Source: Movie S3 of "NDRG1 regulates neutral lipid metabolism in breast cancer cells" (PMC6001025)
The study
The authors lower or raise the level of the protein NDRG1 in human breast cancer cell lines and test what this does to cell growth, survival, shape and lipid handling. Levels are lowered with lentiviral short hairpin RNAs (shRNAs).

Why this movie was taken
It is one of three control movies (S1-S3), to be compared with three movies of NDRG1 knockdown cells (S4-S6). The cells are SKBR3, a human breast cancer line, carrying a control shRNA that targets GFP, so NDRG1 is not targeted. Cells were plated in 6-well plates, left 24 h to attach, given fresh medium, and filmed live by phase contrast at 5% CO2 with autofocus on. There is one panel, in greyscale, with no fluorescent marker. The methods give one image every 10 min for 48 h; the file has 413 frames, which does not fit both figures, so the exact time per frame is unsure. No clock or scale bar is seen in the first and last frames, and the scale is not stated.

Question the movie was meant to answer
How do control cells look and behave over time, in shape and in division?

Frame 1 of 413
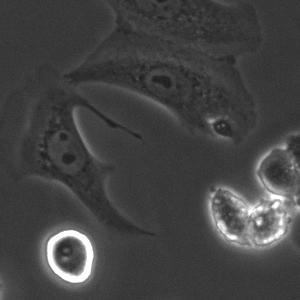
These SKBR3 cells come from a HER2-amplified human breast cancer line and carry an shRNA against GFP, a gene they should lack. NDRG1 should therefore be intact, and the movie asks how such cells normally spread, move and divide, as the baseline for knockdown. In adherent cells generally, actin-driven protrusion and integrin adhesions flatten the cell on the plastic, myosin contraction pulls in the rear, and most cells round up for mitosis and respread afterwards.

At the start, a day or more after plating, the population is mixed. Several cells are well spread and in interphase, with intact oval nuclei and dense nucleoli, where ribosomes are being made. The cell nearest the isolated round one has a broad, thin lamella on one side and drawn-out tails on the other, a polarity that suggests crawling away from the tails. Its concave edges probably hang under tension between adhesion sites. Granules beside its nucleus could be lipid droplets or other vesicles; phase contrast cannot tell them apart.

The isolated round cell is thick enough to give a strong halo. It may be in mitosis, poorly attached or dying; no chromosome plate is clear, so its fate must decide. The compact cells clustered nearby are less spread, and two have bright, granular bodies that may signal stress.

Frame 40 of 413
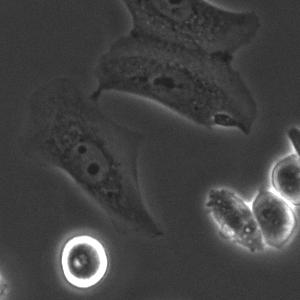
The spread cell next to the round one fills the bay between its two tails. By about frame 14 its thin upper tail has merged into a broadening sheet, and the nucleus then shifts that way while the opposite margin thins and draws in. Probably Rac- and Arp2/3-driven actin growth advances the membrane between the adhered tails. This weakens my suggestion that the cell was crawling away from its tails: protrusion has been redirected toward them.

Its upper neighbour withdraws its pointed end, mostly after frame 14, leaving a blunt corner, as when adhesions release under myosin tension. The dark body near its other end stays at the margin and could be a vacuole or engulfed debris.

The round cell neither divides nor spreads over roughly 4.5 to 6.5 h, too long for ordinary mitosis; arrest, poor attachment or death remain possible. In the cluster, one cell turns smooth and rounder while its partner becomes ragged and knobbly, perhaps blebbing. No division is seen yet.

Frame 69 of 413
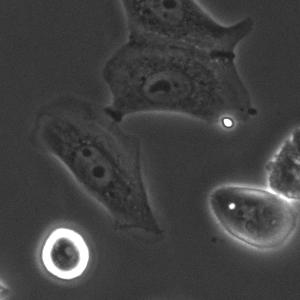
The two clustered cells merge into one outline, the main event here. Their bright border breaks up at frame 41, is gone at 42 and leaves one smooth, vesicle-containing cell by 43. Nothing leaves and the area they cover hardly changes, so departure of one is excluded. Fusion, or late failure of two sister cells to stay separate, fits best; overlap or engulfment is less likely but would need a membrane marker to exclude. Their neighbour turns ragged from about frame 55.

The spread cell is changing direction again, with little net movement of its nucleus. Its upper lamella folds into ruffles and draws back, as when actin-driven protrusions fail to hold new adhesions, while its lower tail broadens into a small sheet with a ruffled edge from about frame 64. The top cell narrows its blunt corner into a horn, probably by myosin contraction around a persistent adhesion.

The middle cell's margin notches open around its peripheral body by frames 45-50, then closes behind it. The body, now a refractile bead, sits at or just outside the edge, which favours debris or a shed fragment over the vacuole I suggested.

The round cell becomes slightly angular and shifts, without dividing or spreading after roughly 8-11 h, so prolonged arrest, poor attachment or death remain.

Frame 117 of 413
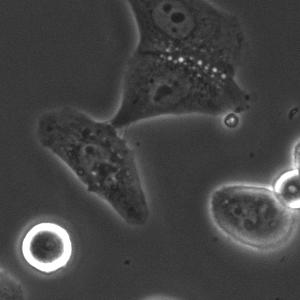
The top and middle cells build up refractile vesicles on both sides of their shared border. Small bodies are visible by about frame 85 and grow by 101-109; one then swells to several times its neighbours' size at 110-115 and is gone by 116-117, leaving a row of smaller ones beside the junction. Such quick growth and loss suits macropinosomes or fluid pockets better than stored lipid, though phase contrast cannot identify them. The top cell meanwhile fills in beside its horn with a broad lamella, so that contraction was temporary, while the middle cell draws in its free side and keeps a corner anchored against the spread cell.

The spread cell ruffles at both ends around frames 85-93, then withdraws its thin sheets and thickens. By 109-117 vesicles crowd the nucleus and blur its lower nucleolus, suggesting vacuolation or stress; early mitotic rounding is possible but unproven.

The isolated cell stays round and undivided after roughly 13.5-19.5 h, losing its angularity. The smooth clustered cell is stable, while its neighbour alternates between smooth and ragged outlines before appearing round, possibly through bouts of blebbing, though it is partly out of view.

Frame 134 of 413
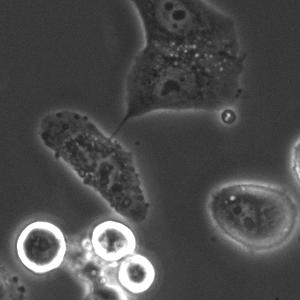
The spread cell is letting go of its middle neighbour and becoming more vacuolated. Their broad contact thins to several strands by about frame 120 and to one taut tether from about 125, probably a retraction fibre held by residual adhesion while both cells contract. The spread cell fills with vesicles, and small knobs stud its margin by 128-131, consistent with stress or blebbing. Its nucleus and dark nucleoli persist, arguing against the early mitotic rounding I raised.

The top and middle cells' vesicles line both sides of their border around 123-125, then look smaller and scattered by 134. This fits mobile vesicles inside each cell better than fluid trapped between membranes.

Two touching, strongly haloed cells edge into view from about frame 123 and stay smooth until 131; then round bodies and bubbling, hazy material spill inward at 133-134. Smooth rounding followed by sudden blebbing is how SKBR3 cells divide in a companion control movie (S1), where two adjacent cells do this almost together, so two neighbouring mitoses are probable. Loosely attached or dying cells drifting in remain possible, because the rounding lay out of view. The smooth cell's round neighbour leaves view by 131, while the isolated cell briefly becomes oval but remains undivided after roughly 15.5-22 h.

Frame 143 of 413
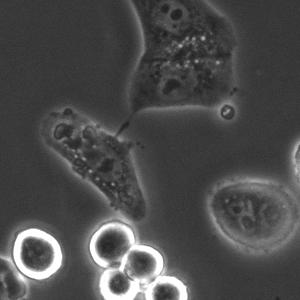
The arriving clump resolves into four smooth round cells, probably two pairs of newly divided sisters. The bubbling, hazy material between the first two bodies draws together from frame 137 and is gone by 140-141, leaving four intact outlines in contact. Cytokinetic blebs retracting as the cortex regains tension would do this within about 1-1.5 h of the first blebbing, whereas dying cells would not be expected to become smoother. In a companion control movie (S1) two adjacent dividing cells also end as four round cells in a row. Their division planes lay partly out of view, so loosely attached cells drifting together are not excluded.

The spread cell is turning over vesicles and surface knobs from frame to frame. Ring-like bodies appear at its lower tip at frame 139, knobs stud its margin at 140 and have largely gone by 141, and large rounded bodies fill its upper end by 143. Turnover this fast suggests blebs or macropinosomes rather than stored lipid, though swelling vacuoles from stress remain possible. The cell remains adherent. The tether thickens from about 140 and the cell's edge peaks beside it, so the contact is being held or reinforced.

The top and middle cells keep a sharp junction, with larger bright vesicles again along both sides. The isolated round cell turns slightly angular but still has not divided after roughly 16.5-23.5 h.

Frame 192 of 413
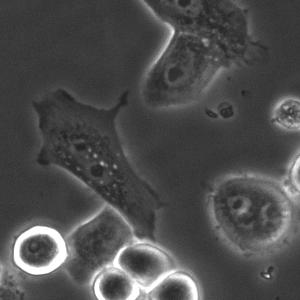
The spread cell recovers from its vacuolated state and respreads. A large rounded body fills its upper end at frame 159, but this has cleared by 167, and broad lamellae reopen at both ends by 171-176 around a plain nucleus with two nucleoli. Actin-driven protrusion probably regained adhesion, so my stress reading now looks at most transient. The tether thins by 159 and has parted by 167.

The uppermost cell of the clump attaches beneath it. It broadens and loses halo from about 167 to 184, then flattens into a thin polygon between its neighbours, fastest between 184 and 188. This shows that the clump cells are alive; re-adhesion through integrins after division would explain it, although loosely attached cells could also do this.

The middle cell draws in its free corners and rounds its lower end, while the top cell extends a ruffled sheet beside their junction. A rough, granular round cell, possibly dying, arrives by 159.

The smooth clustered cell shows two nucleus-like areas by 186-192, as expected if two cells had merged. The isolated cell remains undivided after roughly 22-32 h; a rounded, nucleolus-like body visible inside by 184-192 weakens prolonged mitotic arrest.

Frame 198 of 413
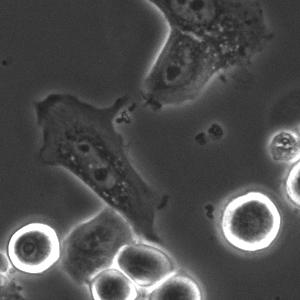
The large smooth cell in the cluster appears to enter mitosis, the first time this happens in full view. Its two pale nuclei with dense nucleoli are clear at frames 192-193, fade by 195-196 and give way to mottled material at 197, as expected when nucleoli disassemble and the nuclear envelope breaks down. Both nuclei change together, and the whole body then rounds as a single sphere, so the earlier merger had probably left one binucleate cell, with extra chromosomes and centrosomes. Its margin turns angular at 197, then within one frame it becomes compact with a strong halo and parts from its round neighbour. In mitotic cells generally, CDK1 dismantles adhesions while RhoA-driven cortical myosin and osmotic pressure round the cell, making room for the spindle. Detachment or death could also round it, but the smooth outline and prior loss of nuclear detail favour mitosis; no chromosome plate is visible yet.

The top cell throws out a very thin sheet at 193, folds it back by 195, then broadens again with more vesicles, perhaps from macropinocytic ruffling. The isolated round cell keeps its nucleolus-like body, again unlike mitotic arrest.

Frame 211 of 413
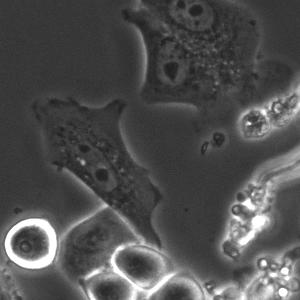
The rounded cell probably divides. It stays a smooth, strongly haloed sphere through frame 208, roughly 1-1.5 h, then becomes oval with a ruffled margin at 209, stretches into a long shape with a narrow waist at 210 and breaks into beaded lobes by 211. Normal SKBR3 divisions in a companion control movie (S1) run the same course: about 12 frames as a sphere, then elongation and violent blebbing over a few frames, as the actomyosin cortex is remodelled for cytokinesis. The speed and order therefore fit anaphase and furrowing better than death by fragmentation, though no chromosome plate is clear and respreading would be needed to decide. Its round neighbour starts blebbing slightly earlier, by 207, so it may be dividing too; material from the two cells then overlaps and cannot be fully assigned.

The top and middle cells flatten and broaden together. Their bright border fades by 209-211 and vesicles mingle across it, while both nuclei stay separate. Thin overlapping lamellae probably hide the junction; fusion is possible but not shown.

The isolated cell keeps its nucleolus-like body and remains undivided. The spread cell only ruffles and extends small marginal sheets.

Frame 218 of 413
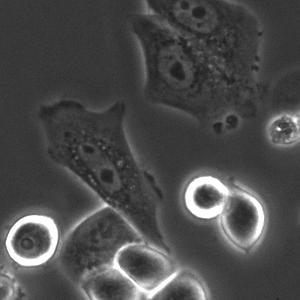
Two smooth, intact cells emerge from the blebbing, which makes division the best reading. The beaded mass compacts at frame 213 and three haloed bodies touch at 215; by 216 the two smaller ones have become a single larger cell. Blebs and lobes are being pulled back as cortical actomyosin tightens, and one daughter probably passed through a two-lobed shape. A three-way division with two daughters rejoining is a real alternative, because this cell had two nuclei and extra centrosomes can build a multipolar spindle, but no spindle is visible. Material from the neighbour also overlapped, so one body could be its daughter. The smooth outlines argue against my death alternative. By 217-218 the larger cell has a thin rim and a pointed end, probably early adhesion.

The middle cell withdraws its horn, and a seam with the top cell shows again near it, arguing against fusion. Their lower sheet advances to the small dark bodies, which now lie at its edge. The isolated cell remains undivided.

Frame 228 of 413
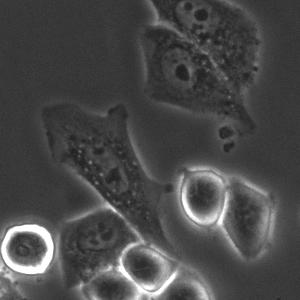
The two smooth neighbours reattach and spread one after the other, as daughters do after mitosis. The larger loses its halo between about frames 220 and 223 and flattens into a polygon pinned at its corners. The smaller only broadens until 226, then by 228 has a thin rim and an anchored corner, probably as integrin adhesions let actin push the membrane outward. Staggered respreading of sisters also follows a division in a companion control movie (S1), so it strengthens the division reading. The size difference may be only a difference in flattening or may reflect unequal division; overlap with the neighbour's material leaves parentage probable, not certain.

The top and middle cells regain a sharp seam by 225-228, further evidence against fusion, while their shared lower sheet retracts into a pointed tail. The dark bodies are left outside and turn about each other, as loose debris would.

The polygonal cell below flattens further, exposing its nucleus and several nucleoli. The spread cell extends a short side protrusion toward the smaller cell by 228. The granular cell is gone after 226, so it was weakly attached. The isolated cell remains undivided.

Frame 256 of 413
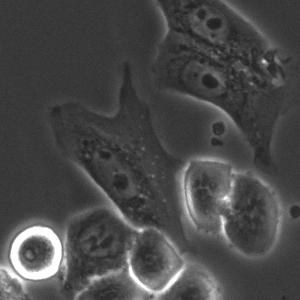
The clump cells continue re-adhering. The smaller paired cell gains a wide rim by frames 233-237, loses much of its halo by 242-247 and reveals nucleolus-like bodies as it flattens. As both cells of the pair thin, their bright border breaks up from about 247 into a granular join with a cleft below it. Overlapping ruffles are likeliest; a bridge left from division or early fusion is possible, but neither is shown. The compact cell beneath the spread cell also turns angular and less haloed, mostly after 247.

The spread cell extends its side sheet until it meets the pair by about 242, and draws its upper lobe into a long spike toward the middle cell, fastest after 251.

The top and middle cells replace their shortened tail with a very thin sheet by 242, probably a burst of actin-driven protrusion. It narrows into a longer tail toward the pair, while dark folds ruffle the outer margin. Their seam blurs again, with nuclei separate.

The isolated cell briefly forms angular points around 242-251, then rounds without spreading or dividing after roughly 29.5-42.5 h.

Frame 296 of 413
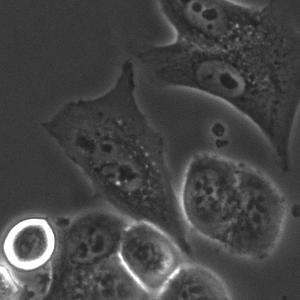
The paired cells seal their cleft and flatten together. A continuous bright seam runs between them by frame 269, so the granular join was not lasting fusion; it breaks up by 276 as the halo fades, leaving one shared outline with separate nucleolus-like bodies. Thin overlapping margins remain likeliest. SKBR3 cells are known to lack E-cadherin, so other adhesion molecules would have to hold such contacts.

The spread cell fills the bay below its spike, mostly after 276, while its upper lobe narrows to a point and its side facing the pair draws in, probably actin growth between anchored tips.

The middle cell pushes a tapered arm to that spike by 296, renewing near-contact with its old neighbour. With the top cell it also replaces outer ruffles with a broad, smooth sheet as their tail shifts outward.

The lower clustered cells keep flattening. The isolated cell gains a corner by 283, but remains rounded and undivided after roughly 34-49 h.

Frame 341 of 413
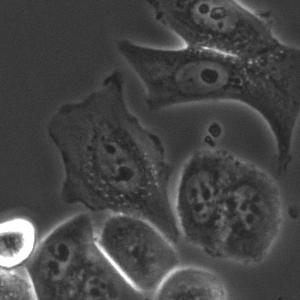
The spread cell swaps its pointed outline for a broad lamella on its free side. A new corner anchors beside the lower cluster by about frame 303, the margin bulges between its corners by 311-319, and ruffles stud its opposite side by 326-341. Its nucleus barely moves, so actin protrusion is reshaping the cell without carrying it forward.

The middle cell widens its tapered arm, adding a thin sheet and a second corner by 326, while the spread cell's spike blunts and the two stay apart. Contact inhibition is possible, though no lasting touch is seen. The top cell ruffles its outer margin, then draws in, and its sharp seam with the middle cell returns by 341.

The pair's seam reappears briefly around 311, then fades, leaving two separate nuclei, again favouring overlap over fusion.

The lower cluster cell shifts toward the isolated cell and tapers at its top, opening a cleft beside its neighbour. It probably nudges the weakly attached isolated cell, which is leaving view, still undivided after roughly 39.5-57 h.

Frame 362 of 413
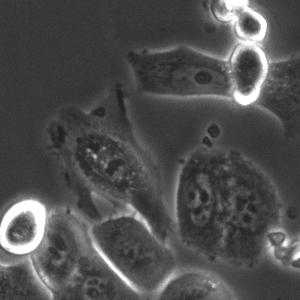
The top cell rounds up and divides, the clearest mitotic sequence so far. Still flat at frame 345, it is a strongly haloed body by 348 and a smooth sphere by 350-351. At 355-356 a faint band crosses it, possibly a metaphase plate. At 358 it becomes a symmetrical dumbbell, at 359 two bodies are joined by a thin neck, and at 360-361 their margins bleb strongly. Rounding to separation takes 10-11 frames, roughly 1.2-1.8 h, fitting spindle assembly, anaphase and actomyosin furrowing, and matching a division in a companion control movie (S1). Blebbing at this stage is therefore normal for these cells and no sign of death. At 362 a large oval body and a smaller round one touch, with more haloed material beyond, so unequal or multipolar division is still possible; respreading would show viability. Its neighbour stays flat with an intact nucleus, so the two had not fused.

The spread cell gathers its vesicle-rich body around the nucleus, mostly after 355, leaving thin, ruffled margins and anchored strands, probably by myosin contraction. Its persisting nucleolus argues against mitotic entry.

The isolated cell moves back into view, correcting my departure reading, still undivided after roughly 42-60 h.

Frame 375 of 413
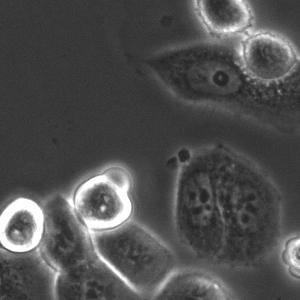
The top cell's division now looks successful, although it passes through three bodies. At frame 363 two small round bodies, joined like a dumbbell, touch a larger one; by 364 the two have become a single oval cell. They could be lobes of one daughter being pulled together, or two daughters of a three-way division rejoining, and part of the sequence lay out of view. The result at 375 is two similar-sized cells, each rimmed by a thin, beaded margin as if re-adhering. The lower flattens quickly by 364, rounds again at 366, then settles, so cortical contraction and spreading probably compete. The final size match weakens unequal division.

The spread cell abandons its adhesions and rounds between 364 and 366, leaving short retraction fibres. Unlike the top cell, which rounded smoothly, it blebs at once: large blebs bulge at 367-370 and, after a smooth moment at 371, again by 372-375, as it shifts against the lower cluster. No plate or furrow is visible and its nucleolus was still present just before, so detachment or stress fits better than mitotic entry.

The middle cell collapses its two free corners into a point by 373, probably by myosin contraction, and keeps its nucleolus. The pair's seam returns, again favouring separate cells. The isolated cell remains undivided after roughly 43.5-62.5 h.

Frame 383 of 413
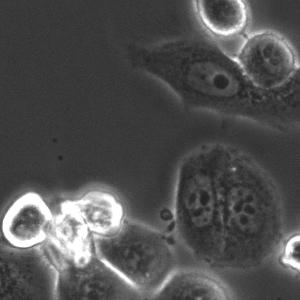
The rounded former spread cell blebs violently and becomes two-lobed, but in a way that fits dying better than dividing. A large bleb on its free side gives way to others lower down by frames 378-379, as when the actomyosin cortex detaches, bulges under pressure and is rebuilt. It elongates with a one-sided notch by 382 and forms two haloed masses by 383, one knobby and lying over its neighbour. By now it has been round for about 18 frames, roughly 2-3 h, against about 10 for the two cells that divided here, and it has blebbed almost throughout instead of only at furrowing. I see no plate or symmetrical waist, although a delayed or failing mitosis could also look like this. Respreading would decide.

The top cell's lower daughter gains a smoother margin and shows nucleolus-like bodies by 383, as expected when nuclei reassemble in G1. Its sister stays rounder; a small knot between them could be a midbody. This strengthens the division reading.

The middle cell ruffles its blunt tip. The isolated cell points toward the lobes, undivided after roughly 44.5-64 h.

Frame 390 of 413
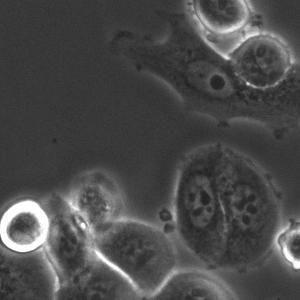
The blebbing former spread cell never completes a division and probably dies. Its two lobes merge by frame 384, separate at 385 and form one knobby body again by 387-388, so they behave like large blebs pulled back by cortical actomyosin. At 390, after about 25 frames or 3-4 h round, its halo vanishes within one frame, leaving a pale, rounded outline around granular contents. That fits membrane rupture, with dense cytoplasm leaking or diluting, perhaps secondary necrosis after apoptosis. Rapid respreading remains possible, since earlier clump cells also lost their halos but recovered, although over several frames.

Also at 390, the middle cell opens its blunt tip into a broad, ruffled lamella, and small ruffles stud the pair's margin. Bursts of actin protrusion would explain both; the cells change no more between these two frames than between others nearby, so a gap in recording is not needed. The pair's seam sharpens.

The top cell's upper daughter now shows nucleolus-like bodies too, strengthening the division reading. The isolated cell rounds again, undivided after roughly 45-65 h.

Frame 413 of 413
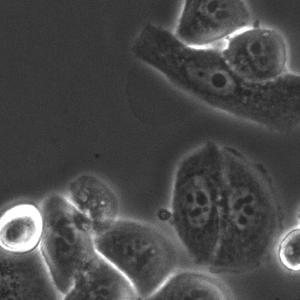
The top cell's daughters respread, completing the clearest division in the movie. The upper daughter loses its last halo between frames 394 and 398 and flattens into an anchored polygon with clear nucleoli. The lower flattens less and stays rounded, its nucleoli persisting. Thin strands span the gap between them around 398-409, either retraction fibres or a late intercellular bridge.

The former spread cell stays a pale, slowly shrinking ghost without blebs or new adhesions. Its bright granules peak by 394-398, then dim. This supports membrane rupture and death over the rapid respreading I left open.

The middle cell stretches its lamella between two corners, then draws them into a blunt arm by 413. A faint rounded sheet appears beside its free edge in that frame, probably a very thin new lamella.

The pair, probably the daughters of the earlier division, keeps a seam and separate nuclei with several nucleoli each, again against fusion. The isolated cell turns oval but ends undivided after roughly 48-69 h, so it is viable but poorly attached, arrested or already dead.

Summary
These SKBR3 cells continually trade adhesion against contraction, and some divide. Probably, actin protrusions spread a cell between anchored corners while myosin pulls weakly held edges in; no molecule is labelled. Times below span the two possible frame intervals. Two clustered cells merged at frames 41-43 into one cell that later showed two nuclei. The spread cell reshaped its lamellae with little net travel, filled with vesicles and knobs (frames 117-143, about 13.5-23.5 h), and respread by frame 171 (20-28.5 h). Two haloed cells at the edge of view blebbed and resolved into four smooth round cells (frames 131-141, 15-23.5 h), probably two divisions; at least three of the four later flattened. The merged cell rounded at frame 198 (23-33 h), elongated and blebbed from 209, and gave two cells by 216 that respread. The top cell rounded by frame 348 (40.5-58 h), pinched apart at 358-359 and gave two respreading daughters by 413. The spread cell rounded at 365 (42.5-60.5 h), blebbed, then abruptly lost its halo at 390 (45-65 h) and left a ghost, probably dead. The isolated cell stayed round throughout.

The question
Largely. Control cells range from flat, polygonal or tapered cells with ruffled margins and prominent nucleoli to round cells, and single cells move between these states. Division follows one pattern: nucleoli fade, the cell becomes a smooth sphere for about 10-11 frames (1.2-1.8 h), elongates, blebs strongly for a few frames, and its daughters stay round before flattening one after the other. The top cell shows this clearly (345-413, partly out of view) and the merged cell very probably does (195-228); a companion control movie (S1) shows the same course. The clump at 131-141 is probably two more divisions that began out of view, and the merged cell's round neighbour may have divided too. Thus the rise in flattened cells comes mainly from respreading daughters. The round-up at 365-390 lasted longer, blebbed almost throughout and probably ended in death. One small field with an uncertain interval gives no division rate, and the effect of NDRG1 loss needs movies S4-S6.

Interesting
First, two clustered cells merged, made a cell with two nuclei, and that cell then divided. Merger and rounding as one cell are well supported; whether it was fusion or failed separation of sisters is not. Three bodies appeared briefly at 215, as also in the top cell at 361-363, before two became one. Retracting lobes of one daughter are the simplest cause, but multipolar division with rejoining is possible. H2B, centrosome and membrane reporters would test this.

Second, the spread cell vacuolated and recovered, then rounded about 22-32 h later and died. Recovery is clear; a link to the death is a guess. Fluorescent dextran, a lipid-droplet dye and lysosome markers would identify the vesicles, while caspase and membrane-integrity dyes with a cell-cycle reporter would separate apoptosis, necrosis and failed mitosis.

Third, the isolated cell never spread or divided over 48-69 h, while other round cells reattached. Poor integrin adhesion or arrest are possible, but it could be dead. Its persistence is certain, its cause is not. Viability dye, integrin and FAK staining, and fibronectin coating would distinguish these.

